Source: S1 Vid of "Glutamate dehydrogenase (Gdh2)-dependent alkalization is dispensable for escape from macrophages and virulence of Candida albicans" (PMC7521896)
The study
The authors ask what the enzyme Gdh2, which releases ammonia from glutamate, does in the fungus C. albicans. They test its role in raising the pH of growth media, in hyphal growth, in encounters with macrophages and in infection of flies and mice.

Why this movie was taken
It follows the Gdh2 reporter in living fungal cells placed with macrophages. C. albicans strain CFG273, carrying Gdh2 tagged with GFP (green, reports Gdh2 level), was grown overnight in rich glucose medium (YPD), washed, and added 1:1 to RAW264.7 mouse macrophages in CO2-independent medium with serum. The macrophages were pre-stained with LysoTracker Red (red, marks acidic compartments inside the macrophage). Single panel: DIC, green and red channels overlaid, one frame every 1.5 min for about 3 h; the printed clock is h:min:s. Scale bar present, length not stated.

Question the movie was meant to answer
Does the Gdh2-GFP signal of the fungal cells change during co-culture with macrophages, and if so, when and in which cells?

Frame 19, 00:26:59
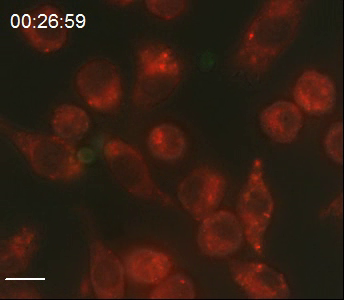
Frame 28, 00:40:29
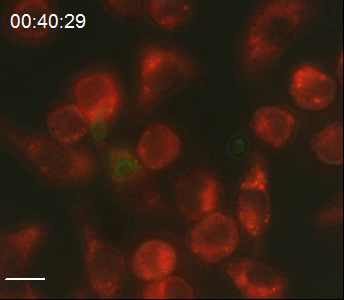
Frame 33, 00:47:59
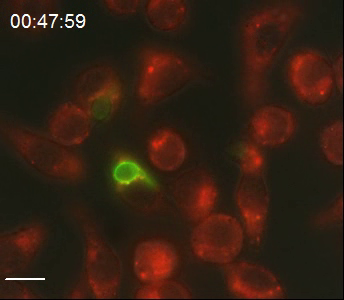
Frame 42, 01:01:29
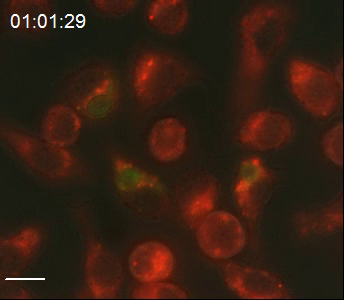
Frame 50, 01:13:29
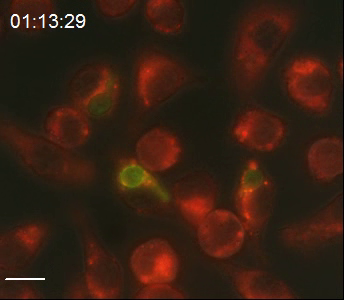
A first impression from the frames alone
A rim-and-tail flare builds within minutes of uptake and collapses within one frame interval. Frames: at 47:59 the yeast has an intense rim and a bright tail. At 50:59 rim, tail and interior are all dim while neighbouring macrophages look much the same. Established: making, maturing and degrading a GFP fusion is normally slower than this, and a reportedly cytoplasmic enzyme should not outline the cell. Inference: the light may come from the phagosome lumen or membrane, with sudden loss by quenching, leakage or membrane rupture and repair. Host fluorescence at the phagosome or release of fungal fluorescent material are possible sources.

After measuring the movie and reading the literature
Green phagosome flare builds, then suddenly vanishes
Around one of three yeasts swallowed by macrophages in this movie, a green shell and tail brightened about six-fold in under eight minutes and lost some 70% of that light within 90 seconds, too fast to be the yeast making and destroying its tagged enzyme; the light may come from the compartment around the yeast, but its source and the cause of the loss are untested.

The decisive tests cannot be run on this movie: there is no untagged yeast, dye-free host, z-stack or phagosome damage reporter. What follows separates what is seen from what is inferred.

Seen: in one of three captured yeasts, green light around the yeast rises about 6.4-fold from frame 28 to 33, remains bright in frame 34, and falls by 70% in the next 1.5 min. The rim exceeds the interior, a tail beside it is continuous with it, and all three dim together. Field brightness, the second yeast, image position and neighbouring sharpness do not change. The same fraction is lost inside every circle from 10 to 36 px, so light has gone and not merely blurred. The first reader's observation holds, with the fall placed at frames 34-35.

Weaker drops of at least a quarter also occur: 8 in yeast 1 counting the collapse, 3 in yeast 3, none in yeast 2. These are less telling. Yeast 1 also has 7 equally sharp rises, so it is not a clean fill-and-leak pattern; only yeast 3 falls sharply without rising sharply. Rim red falls in 10 of the 11 drops, but red and green steps are correlated just as strongly in yeast 2, where nothing happens. Some small fluctuations therefore probably reflect focus or the compressed overlay, as the authors argued to reviewers.

Inferred: turnover of a GFP fusion does not suit this speed, and Gdh2-GFP is mitochondrial in this paper, with a population gain of about 1.3-fold by my reading of Fig 4C. A signal from the phagosome compartment fits better. Loss by leakage or pH change is plausible but unproven. The green substance is unknown: red bleed-through is unlikely, a LysoTracker product is conceivable, yet uninfected cells do not turn green and my searches found no support. The flare did not recur in the two other movies opened, neither of which is a matched control.

Fig 4B at '27 m' shows this flare as reporter signal. Fig 6B plots rapid pHrodo falls and recoveries that the authors ascribe to focus. The nearest known biology is the repeated pH flashes of C. albicans phagosomes in the same macrophage line at 3 h. What may be new is only an early event of that kind, seen once. The practical caution is narrow: this frame should not by itself be read as Gdh2 induction.

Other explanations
1. Focal or axial movement of this phagosome, the authors' account of transient decreases and of rapid pHrodo changes in Fig 6B: about 30%, higher for the smaller drops. For: widefield with software autofocus; sharp rises match drops in yeast 1; shared red-green fluctuation in all three yeasts. Against for the flare: 70% lost equally to 36 px and to 45 px, field and neighbours unchanged, other yeasts not synchronised (step correlation 0.03).
2. Gdh2-GFP induction then loss as most of the flare: about 10%. For: reporter strain; the authors report more GFP in internalised cells, about 800 to 1075 units by my reading of Fig 4C, 1.3-fold after 1 h. A small real induction beneath the flare is quite possible. Against: 6-fold rise, rim and tail, 1.5 min loss.
3. Source of the green, given a phagosomal origin: LysoTracker photoproduct, host autofluorescence, or released fungal material; cannot tell. For a photoproduct: one S2 host's green/red ratio rises 0.57->1.32, with a mask that also catches hyphae, and the authors call it autofluorescence. Against: uninfected S1 hosts stay near 36-39 green. No photoconversion paper found in three searches; the idea is from memory.
4. Bleed-through of red into green: under 5%. At r 8-10 px green goes 57->129 while red goes 71->87, frames 30-33.
5. Exposure or lamp change: excluded by far field and second yeast.
6. Acid quenching of a green fluorophore would brighten on leak, not dim; sign against a simple pH reading of GFP.

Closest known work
PMC6134096 (opened): Westman 2018. Same: C. albicans in RAW 264.7 phagosomes, abrupt reversible events, up to 6 pH flashes per phagosome, read as tears and repair before rupture. Differs: ratiometric pH every 5 s, at 3 h, with hyphae; here an unidentified green signal every 1.5 min soon after uptake. Left as new: the early timing and the green rim-and-tail signal, from one event, with leakage unproven.
PMC4324242 (passages opened): LysoTracker Red live imaging of C. albicans phagosomes every minute, and actin flashes around the yeast; no such green flare in the passages read.
PMC7713255 (opened): lysosome insertion preserves phagosome integrity; no such flare.
PMC7521896 (source, opened): shows the flare frame as reporter signal.

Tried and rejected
Rejected for the flare: exposure change, camera shift, clipping, red bleed-through, whole-field defocus.
Weakened by a test: the idea that yeast 1 is a sawtooth. Counting gives 8 sharp drops and 7 sharp rises; the negative skew owes much to the one collapse. Coupling of red loss to green loss is not specific, since yeast 2 shows the same correlation.
Inconclusive: whether the tail is a germ tube or a host compartment; compression noise hides it, a hypha later leaves on the opposite side while a tube remains on the tail's side. No LysoTracker photoconversion paper found. No clean flare in S2. The file is a compressed overlay with DIC in all channels, so all values are display values.

